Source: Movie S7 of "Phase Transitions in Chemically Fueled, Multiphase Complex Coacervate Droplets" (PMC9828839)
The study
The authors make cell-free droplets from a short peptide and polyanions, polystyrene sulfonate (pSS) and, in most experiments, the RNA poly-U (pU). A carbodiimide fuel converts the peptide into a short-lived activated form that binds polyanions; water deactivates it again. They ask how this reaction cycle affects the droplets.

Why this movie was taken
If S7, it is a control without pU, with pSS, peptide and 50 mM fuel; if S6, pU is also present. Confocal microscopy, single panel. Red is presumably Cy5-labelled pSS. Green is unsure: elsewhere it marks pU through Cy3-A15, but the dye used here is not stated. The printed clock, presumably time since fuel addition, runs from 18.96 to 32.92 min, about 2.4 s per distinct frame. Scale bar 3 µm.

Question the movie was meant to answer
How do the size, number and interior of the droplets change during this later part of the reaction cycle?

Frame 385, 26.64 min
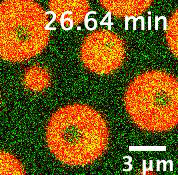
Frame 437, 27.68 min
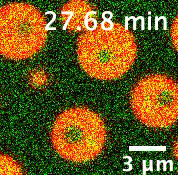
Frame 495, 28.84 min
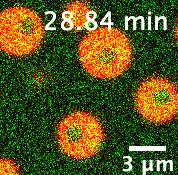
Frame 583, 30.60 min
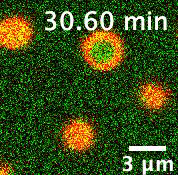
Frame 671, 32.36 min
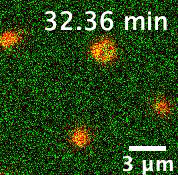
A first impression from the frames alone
Outlines contract far more on vacuole loss than the visible vacuole can explain. Seen: each droplet loses a vacuole of about 1.1-1.3 µm within 2.4 s and contracts by 0.2-0.3 µm in diameter in the same step. Removing a 1.2 µm sphere from a droplet about 3.8 µm wide should shrink its diameter by only about 0.04 µm. The observed step would need a void equivalent to about 2 µm. Inference: most of the void lay outside the focal plane (elongated or several vacuoles), or some pSS phase was ejected, or a flattened droplet changed shape. The later hollow droplet, sectioned near its core, closes roughly as its shell volume predicts, which favours hidden void volume in the other three.

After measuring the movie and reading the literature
Vacuole loss shrinks droplets; the excess looks optical
In 3 of 3 dissolving droplets the outline shrinks abruptly when the internal watery bubble vanishes, about 2.5 to 3.5 times more than the visible bubble predicts; in two of the three the gap disappears if one confocal slice and a saturated display made the bubble look too small, which no z-stack has tested.

Late in the fuel cycle these droplets shrink steadily around a watery vacuole. Between 28.84 and 29.28 min three of them lose it one after another, and in 3 of 3 the outline contracts. No z-stack exists, so where the missing volume was cannot be seen; what follows about cause is inference.

The sizes first given need trimming. All droplet radii fluctuate together, the mark of shared focus change. The lower droplet's contraction spans two intervals and overlaps such a change. With it removed, diameter steps are about 0.15, 0.13 and 0.19 µm. They are real: placebo steps placed at other times never reached their size, 0 of 57. A cruder regression agrees in direction but is weaker. The visible vacuoles predict only 0.04-0.06 µm, so the mismatch is about 2.5 to 3.5-fold.

The mismatch probably says more about the image than the droplets. A slice shows a sphere's full width only through its centre. These vacuoles are pale, losing only 50-71% of the droplet's red signal, and about half the interior red pixels are saturated, hiding a void's soft rim. I simulated spherical voids with blur, noise and saturation. In all three, the matching void is larger than it looks. For the lower and upper-left droplets it is large enough to explain the contraction, which was not used in the fit. Those two outlines also recoil away from the lost void by a matching amount.

Evidence against counts too. The right droplet's simulated void falls short (10-10.75 px against 11.9 needed) and its centre does not recoil. The later hollow droplet, offered as a case that closes as predicted, shrinks from 18.4 to 16.4 px where its visible void predicts 17.1, a 1.5-fold excess; there my simulation overshoots (13-14.5 px against about 12.5). Blur and noise were assumed. No red material appears around any of four droplets, but dissolved polymer could escape within a frame. I therefore put the optical explanation at about 70%.

Figure 2h shows the same droplets, making this Movie S6 with pU, and stops before the losses. Neither the passages nor the other figures opened show a loss. Expulsion with shell collapse is already known in related peptide/pSS droplets (PMC10582082), and popping with deflation in DNA droplets (PMC10275875). None of five other movies tests it.

The contraction is real and of a known kind; its apparent excess is most likely a limit of single-plane imaging, shown quantitatively in two droplets only.

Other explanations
1. Focus drift alone. For: it accounts for about 40% of the lower droplet's raw step. Against: 3 of 3 steps survive its removal and exceed 57 of 57 placebos. A certain contributor, about 5% as main cause. A private vertical jump of one droplet at the moment of loss is not excluded by this test; about 5%.

2. Off-equator section amplifying contraction. For: blurrier edges of the lower and right droplets. Against: fitted focal height is near the droplet centres, giving only about 1.0-1.3-fold (inference). Minor contributor, under 3% as main cause.

3. Ejection of pSS phase. For: the right droplet's shortfall; ejecta above or below the slice, or quickly dissolved, would be missed. Against: no red rise in 4 of 4, no fragments in a check, not needed in 2 of 3. About 6%.

4. Several or z-elongated vacuoles. For: same hidden volume; multiple vacuoles are reported in related droplets. Against: one sphere suffices in 2 of 3. About 10%.

5. Relaxation of a flattened droplet. For: no z data. Against: PVA-coated wells should limit wetting. About 4%.

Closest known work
PMC10582082 (opened, passages), nearest: peptide/pSS droplets in a fuel cycle; the vacuole interior is expelled when the shell is too thin and the shell collapses to a droplet, repeatedly. Same event. Differs: the passages read do not compare contraction with visible vacuole volume.

PMC10275875 (opened, passages): DNA droplets; vacuoles pop at the interface with rapid deflation and bursts of motion; swelling accompanies vacuole growth. Same mechanics, other chemistry and far larger scale.

PMC7560875 (opened, passages): peptide/RNA droplets swell as vacuoles grow, later fragment. No one-step contraction in those passages.

PMC9400878 (opened, passages): z-stack volumes of fuel-driven droplets; vacuoles, then division.

Left as new: only a volume budget in three droplets, which mostly exposes a measurement bias.

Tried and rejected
Full-disc fits couple outline and vacuole; replaced by edge-only fits. Joint fits started at focal heights 12 and 18 px gave worse costs and absurd radii; starts of 21 px and above agree. A first simulation without calibrated clipping was replaced by a check. The no-vacuole control in s007 was too noisy (18 tracks, fractional step SD 0.048, larger than the effect) and counts for nothing; placebo steps replaced it. Folders other3 and other5, present but not opened by me, were only glanced at and are not counted. A search on slicing bias found nothing relevant.

